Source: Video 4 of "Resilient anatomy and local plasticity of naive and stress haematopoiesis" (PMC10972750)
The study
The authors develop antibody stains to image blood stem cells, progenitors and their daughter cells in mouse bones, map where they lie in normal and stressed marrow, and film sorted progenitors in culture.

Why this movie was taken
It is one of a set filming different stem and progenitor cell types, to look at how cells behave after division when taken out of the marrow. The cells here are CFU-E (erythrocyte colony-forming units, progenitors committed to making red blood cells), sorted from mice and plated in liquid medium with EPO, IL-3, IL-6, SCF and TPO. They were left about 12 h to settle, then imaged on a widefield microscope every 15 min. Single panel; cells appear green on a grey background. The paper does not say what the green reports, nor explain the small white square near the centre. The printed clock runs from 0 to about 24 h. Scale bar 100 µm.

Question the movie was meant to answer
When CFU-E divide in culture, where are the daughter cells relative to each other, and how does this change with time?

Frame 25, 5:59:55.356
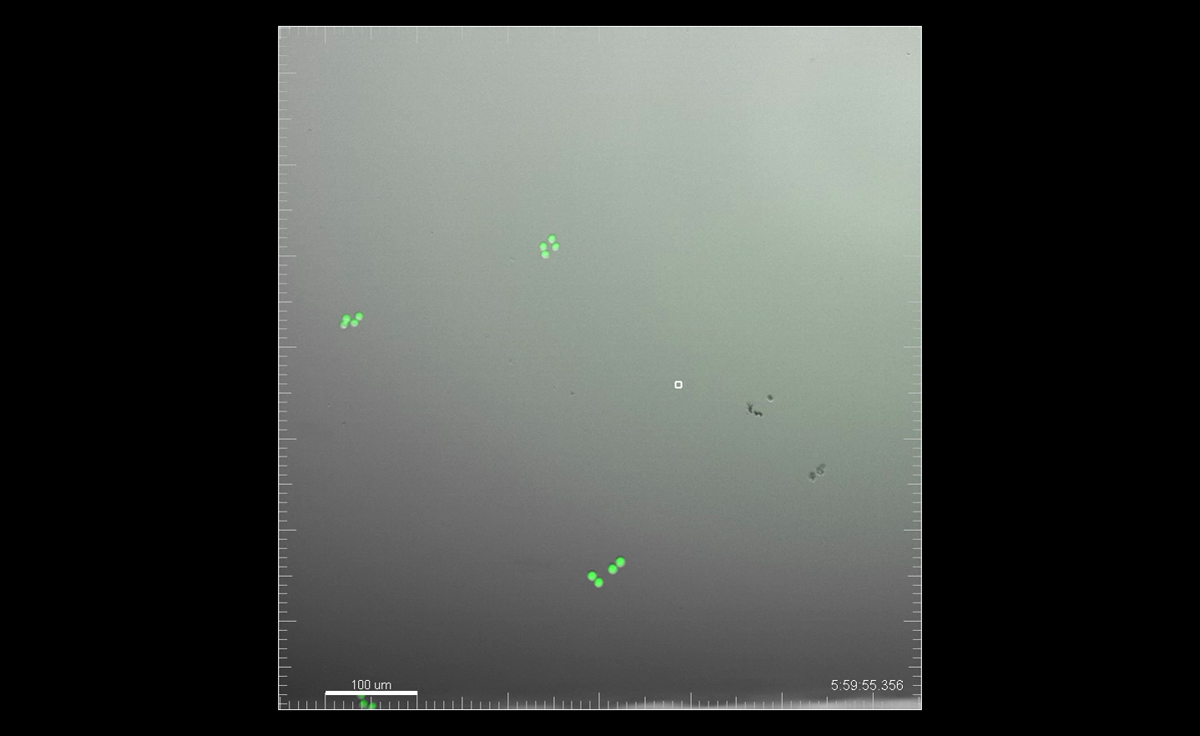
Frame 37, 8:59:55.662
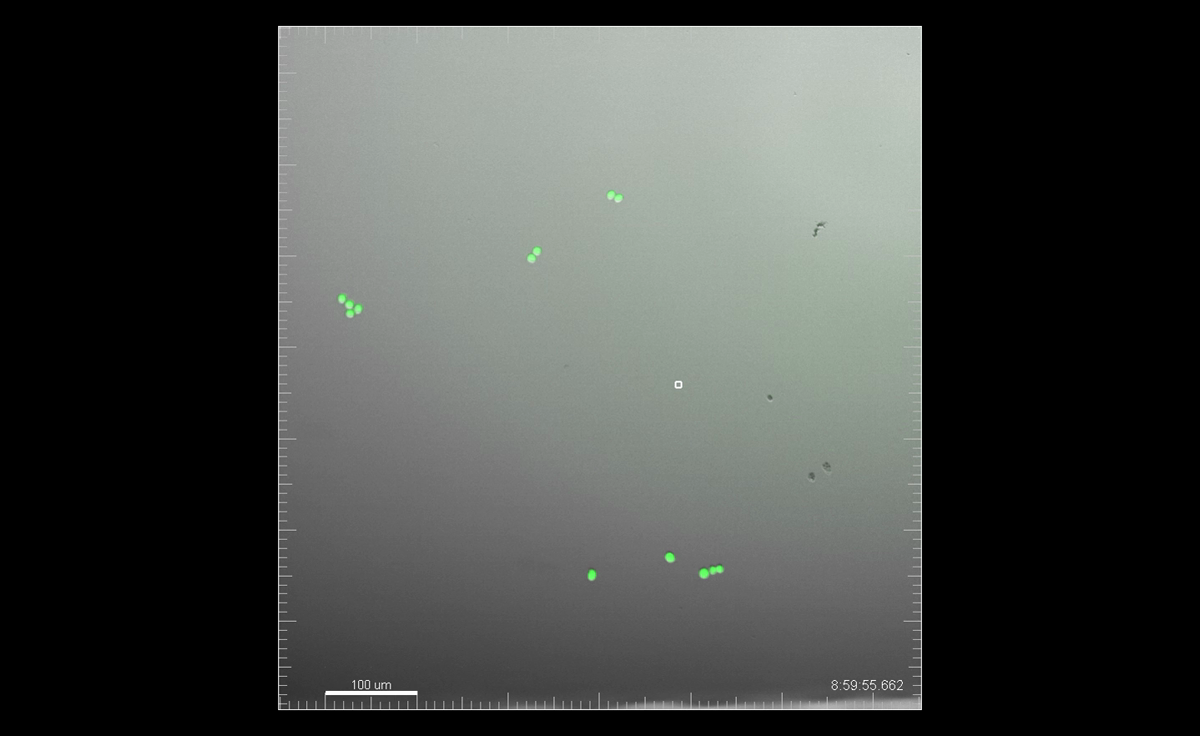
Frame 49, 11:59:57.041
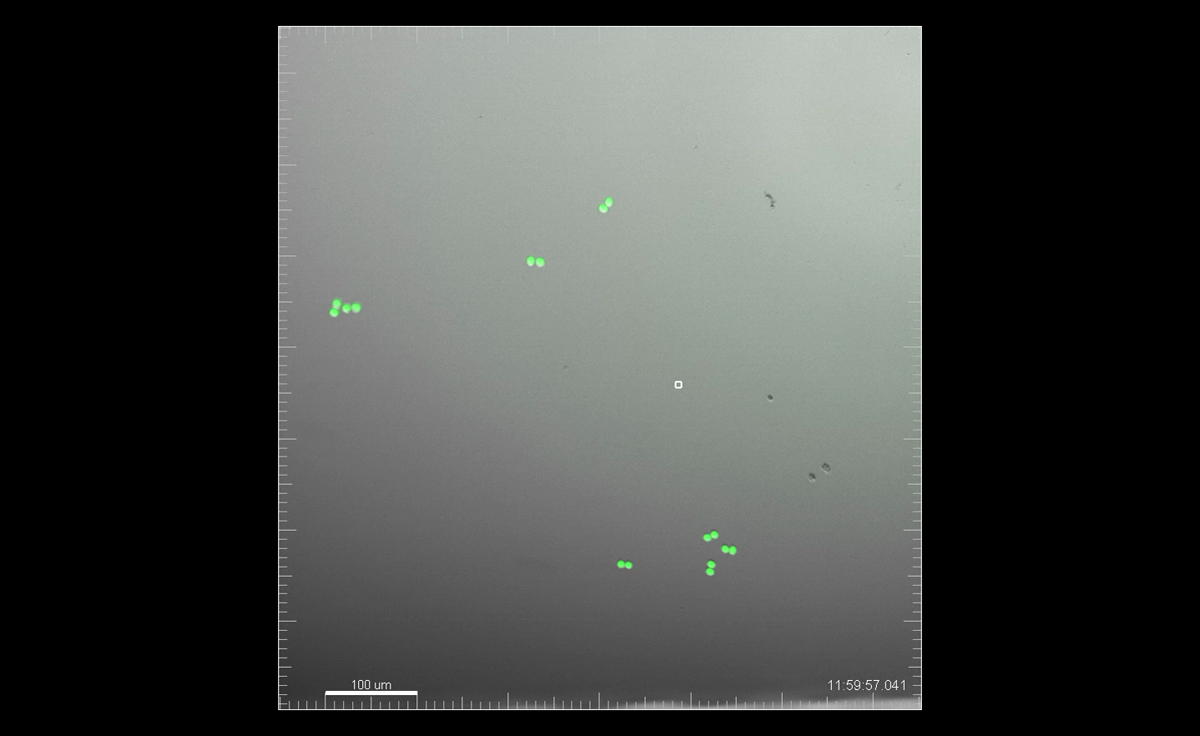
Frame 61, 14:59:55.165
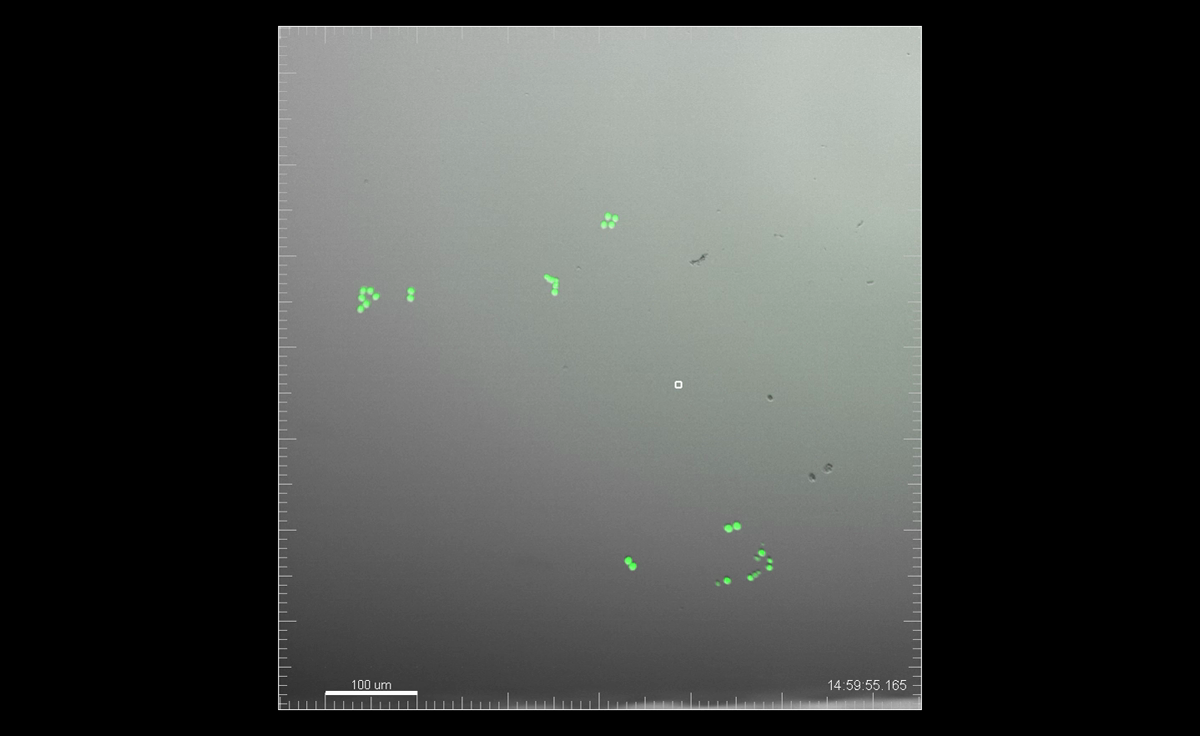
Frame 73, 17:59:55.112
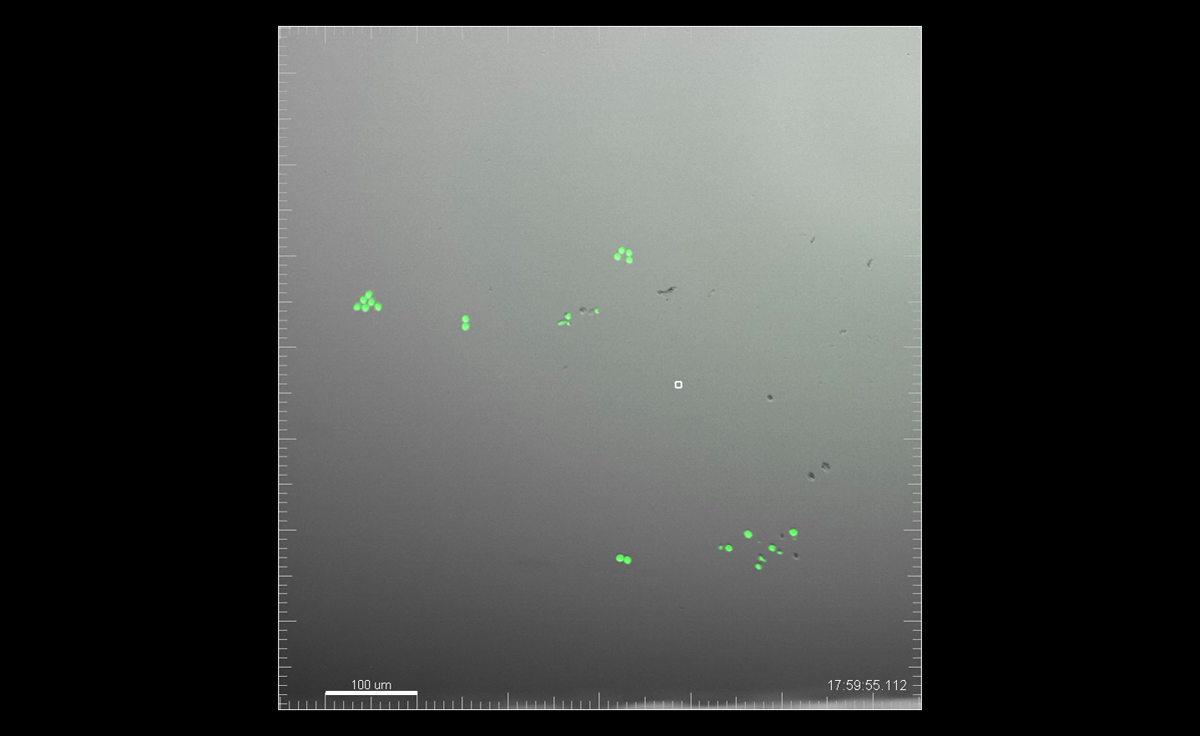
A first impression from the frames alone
Relatives separate one-sidedly: one partner holds its place while the other leaves, usually toward the same side. Seen: separation is rarely mutual. When the lowest doublet opens, one cell stays within a few µm while its partner travels about 60-90 µm. When the nearer known sisters part, one holds position and the other moves about 50 µm. The edge foursome-plus group stays while its doublet travels about 100 µm. When that doublet opens, one sister stops and the other goes about 75-80 µm further, then also stops. Nearly all movers go to the same side. Yet the loose debris clump moves the opposite way during about 3:15-6:45 and again after about 10:15, while the edge doublet is still advancing. Inference: daughters may differ in anchorage or in motile state, so dispersal would depend on which sister lets go of the substrate rather than on the sisters repelling each other. Layered convection, with flow near the dish floor opposing flow higher up, could also give a shared direction. The notes leave currents versus crawling open but do not describe this mover/stayer rule.

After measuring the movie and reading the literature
One relative stays while the other leaves
In 8 of 8 hand-picked separations of cultured red-cell progenitors, one relative or group shifted only 2–23 µm while the other went 31–124 µm rightward, but stayers can move later, movers can stop or turn back, and this movie cannot tell crawling from drifting in the medium.

The cause of the movement cannot be settled from this movie: it has no floor-level beads, no dish rotation and only 15-minute frames. What can be measured is who moved.

CFU-E are round progenitors that, according to the paper, stay attached for the first two hours after division. The movie runs longer, and relatives eventually part. In 8 of 8 separations that I chose and measured, one partner or group shifted 2-23 µm while the other went 31-124 µm. In the cleanest, one cell shifted 2 µm and its partner 109 µm in 90 minutes. Equal random walkers would typically give a ratio near 0.55; here it is 0.02-0.26, and 6 of 8 stay that low if identities are swapped. All eight movers went right over these windows. The stage did not drift. The events are nested in three families and only three are single cell against single cell, so the statistics are indicative.

Roles do not last. Two stayers later moved 34 and 49 µm. Three movers parked, one within a pixel for almost four hours. One mover turned back left at the end, and another joined a related group. I read this as stop-and-go mobility with only one relative free at a time. Repulsion fits poorly. A fixed sister difference is not supported.

Flow is not excluded. A dead clump wanders as fast as the cells, two families moved down together early on (correlation 0.73), and dying pairs also drifted rightward without a clear stayer. Against one current, the edge doublet advanced right while the clump and most specks went left. Over six separation windows the clump went right in three and left in three, so a steady counterflow fits no better. Crawling is possible, yet the cells look round and pairs turn as units. Anchorage or integrin differences are inference only.

Among four other movies the pattern appears in one, the HSC; MPP daughters and the first MDP pair both travel, and GP do not separate. Supplementary Fig. 3 already plots the one-sided HSC case, beside a CFU-E pair travelling together. Human progenitor tracking already links motility to cell state, committed erythroid cells being least mobile.

What is left as new is small: late one-sided separation of mouse CFU-E relatives in one movie, a further case of a pattern visible in the source's own HSC plot, with passive drift still open.

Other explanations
1) One uniform current carrying all free objects, about 10%. For: debris clump median step 12.9 µm per 15 min, as fast as cells; early frames show shared vertical motion of the upper and left families (correlation 0.73, both moving down); mid-movie x correlation 0.62 between left and lowest families; dying cells also drift right. Against: edge doublet +4.1 µm/frame in x vs clump -1.2, correlations -0.14 and -0.11; most specks in fr 51-84 go left; other family correlations are weak or negative.
2) Layered convection with intermittent sticking, about 35%, overlaps the best explanation. For: opposite debris drift, shared cell direction. Against a steady form: the clump moved right during B/C (+70,-147 µm), E (+33,+7), G (+23,-24) and left during D and F, and net left during A: 3 windows of 6 each way. Changing flow is not excluded; heights unknown.
3) Active crawling of one relative, about 35%, overlaps the best explanation. For: movement against debris. Against: round cells, doublets turning as units.
4) Fixed mover/stayer sister fate, about 7%. Against: roles change.
5) Mutual repulsion, about 3%.
6) Stage drift or tracking error, under 2%.

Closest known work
Nearest: PMC10972750 (source, opened). Same: Supplementary Fig. 3 plots a one-sided HSC separation. Differs: CFU-E are shown only attached up to 2 h.
PMC9519589 (opened by passages): human megakaryocyte-erythroid progenitors tracked in semisolid collagen; committed erythroid progenitors least motile and in tight colonies, E-destined progeny of bipotent cells move more. Same: motility varies with state within clones. Differs: human, semisolid medium, no sister mover/stayer comparison in passages read.
PMC4649139 (abstract only): human HSC vs progenitor motility in vivo. PMC5702049 (abstract only): about 30% of gut organoid sisters separate, with basal tethering.
Left as new: late (hours after division), one-sided separation in mouse CFU-E, in one movie. Five title/abstract searches found no report of it.

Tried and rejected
Stage drift: rejected. Identity swaps: 6 of 8 keep ratio at or below 0.26, E and H weaken. Equal-motility null: unlikely, but events were selected. Single common current as sole cause: disfavoured, yet early shared motion and drifting dying cells speak for some flow. Fixed roles: rejected. Lasting rightward direction: H's mover reversed. Scripts 7 and 8 printed nothing and were rewritten. Not possible here: beads, dish rotation, faster imaging, adhesion stains, second CFU-E movie.

